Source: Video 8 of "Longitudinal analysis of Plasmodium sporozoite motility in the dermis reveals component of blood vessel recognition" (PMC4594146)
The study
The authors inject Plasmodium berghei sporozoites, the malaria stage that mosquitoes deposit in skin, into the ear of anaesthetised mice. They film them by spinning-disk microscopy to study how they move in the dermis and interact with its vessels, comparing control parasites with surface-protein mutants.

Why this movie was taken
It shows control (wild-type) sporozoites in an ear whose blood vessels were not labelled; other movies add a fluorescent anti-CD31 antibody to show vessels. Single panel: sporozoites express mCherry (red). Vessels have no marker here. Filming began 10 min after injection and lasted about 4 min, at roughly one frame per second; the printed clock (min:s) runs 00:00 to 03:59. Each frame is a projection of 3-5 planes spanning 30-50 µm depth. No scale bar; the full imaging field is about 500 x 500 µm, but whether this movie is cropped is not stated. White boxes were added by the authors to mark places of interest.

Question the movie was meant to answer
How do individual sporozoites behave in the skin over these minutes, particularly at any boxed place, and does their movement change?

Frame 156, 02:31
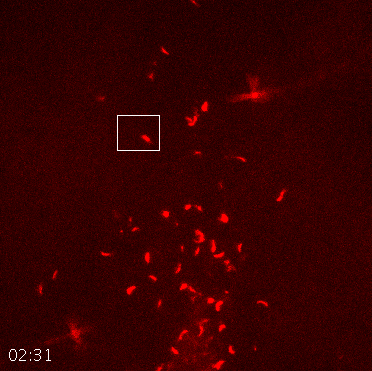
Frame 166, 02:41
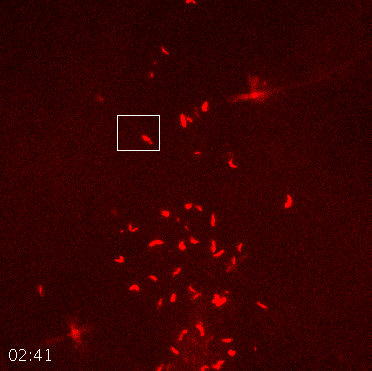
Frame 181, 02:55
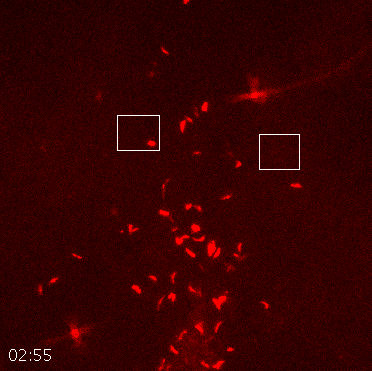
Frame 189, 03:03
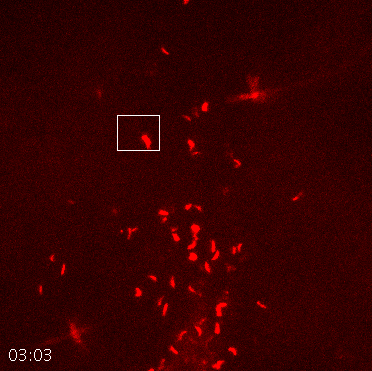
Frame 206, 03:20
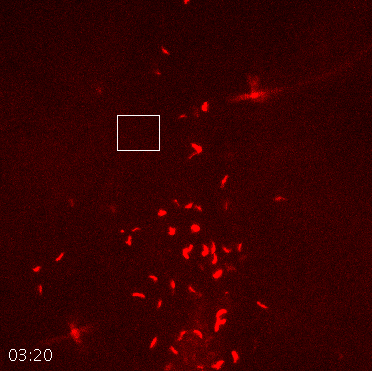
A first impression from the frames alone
A sporozoite is transported at intermediate speed, stops, creeps back, then vanishes when the next cell passes. Seen: a faint cell leaves the second box near 02:50, is a long thin arc just above the crowd at 02:55, and lies beyond a resting parasite at 02:57. By 03:03 it is shorter and closer to that parasite, and it is gone after the 03:04 streak. The notes measure 15-20 µm/s. Inference: it was carried by slow flow, attached or lodged, restarted its motor against the flow, and was then torn off. This would be parasite adhesion inside a skin vessel, which the background does not mention.

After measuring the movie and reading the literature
A swept-away malaria parasite stops in its channel
One malaria parasite carried along what is probably a skin blood vessel stopped, moved back about 10 pixels at crawling speed, stayed while a second parasite swept through the same channel, and was gone a second later; why it stopped and moved back is untested.

What could not be tested comes first: this ear has no vessel label and no plasma tracer, so flow direction, vessel identity and adhesion are inferred, and there is one event (1 of 2 carried cells here; 0 of 4 other movies, three of them with poor time resolution).

The sequence itself is real. A faint sporozoite (A) leaves the second box, runs round a smooth arc as a thin body aligned with its path, and moves at 15-24 px/s, roughly 15-24 um/s if a pixel is about 1 um. A neighbouring glider moves about 2 px per frame. A passes a Y-shaped meeting of two paths near (165,180), passes a resting parasite, and stops at frame 184 about 15 px beyond it. Over five seconds its centre moves back from y 228.0 to 218.4. Both ends shift, so tilting alone is unlikely, although the body also shortens and dims.

The informative moment comes next. The parasite in the first box (B) is swept away. Frames 190 and 191 hold several images of it, as expected if about four focal planes are taken in turn and projected. It runs down the other arm of the Y into the same trunk at about 60-110 px/s and continues past A's position. Meanwhile A shifts about 2 px and lengthens downstream; B travels about 78 px or more, of which at least about 48 px is in the shared trunk. In frame 192 A is gone and a faint streak begins where it was. B was already beyond that point, so the streak is best read as A leaving. The shared stretch lights up in only three of 246 frames, so such streaks are not common background.

I infer that A was held against a flow strong enough to move B. That supports "attached or lodged" without choosing between adhesion and wedging. The retreat has gliding speed, but weak back-flow would look alike. The disappearance follows B's passage; a flow surge could have removed both.

The authors box both sites as blood-vessel invasion defined by sudden speed. In the passages read and in Figure 5 and its supplement, they do not describe what follows entry. I inspected the candidate sites in Video 7 only in part and found no second example.

The nearest published statement is that some sporozoites move under 15 um inside a skin vessel before being carried off (PMC10205706). Here slow movement comes after transport. Sequestration inside vessels is known in liver, so this is one new instance of a known kind. A labelled wall with a plasma tracer would decide it.

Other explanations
1) Flow stall and weak back-flow, then resumption: fits the slowing, the 2 px/s retreat, and A and B leaving within 2 s. It does not alone explain A staying while B swept by. As cause of the retreat, 0.35.
2) Mechanical lodging with recoil: fits the halt and sudden loss, and also fits A staying put; a 10-px recoil over 5 s is slow. 0.2.
3) Tilt only: shortening and dimming favour it; the upper end moving about 8 px does not. 0.1.
4) Another parasite rising into focus: kymograph is continuous from 178 to 184. 0.05.
5) A and B in different vessels at different depth: paths coincide below (165,180), and the 192 streak follows B's line, but depth is not recorded. 0.12.
6) Lymphatic drift: A's speed is intermediate; authors box it as blood-vessel entry and B is fast in the same trunk. 0.1.
(Causes overlap; they do not sum to 1.)

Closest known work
PMC10205706 (passages opened), nearest: P. berghei in mouse ear; in the 12% of entries not within 10 um of the last slow point, sporozoites "shortly moved inside the vessel (<15 um) before being carried away". Same: slow movement inside a skin vessel. Different, and what is left as new: here it follows transport (carried, stopped, moved back, gone), n=1.
PMC4594146 (source, opened): reports the entry, not the sequel.
PMC8033530 (passages opened): same entry definitions; no post-entry arrest in those passages.
PMC6247089 (passages opened): reduced entry with antibody; no post-entry arrest in those passages.
PMC8247013 (passages opened): sequestration in liver sinusoids through CSP and heparan sulfate; different organ.
PMC11828480 (passages opened): sporozoites in liver sinusoid lumen; different organ.
Frevert et al. 2005, liver: from memory only, could not be opened, not used as evidence.

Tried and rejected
Drift and frame repeats: none near the event. Automatic centroids: frame 177 picked the neighbour, frames 186-187 merged with a faint neighbour (length 22-25 px); replaced with a narrow strip. First length-based scale found one cell; repeated. Tilt-only and different-cell readings: made unlikely, not excluded. Video 7 candidates inspected were gliders or boxed entries. Against the reading: shortening and dimming during the retreat; 1 of 2 carried cells only; no repeat in other movies.

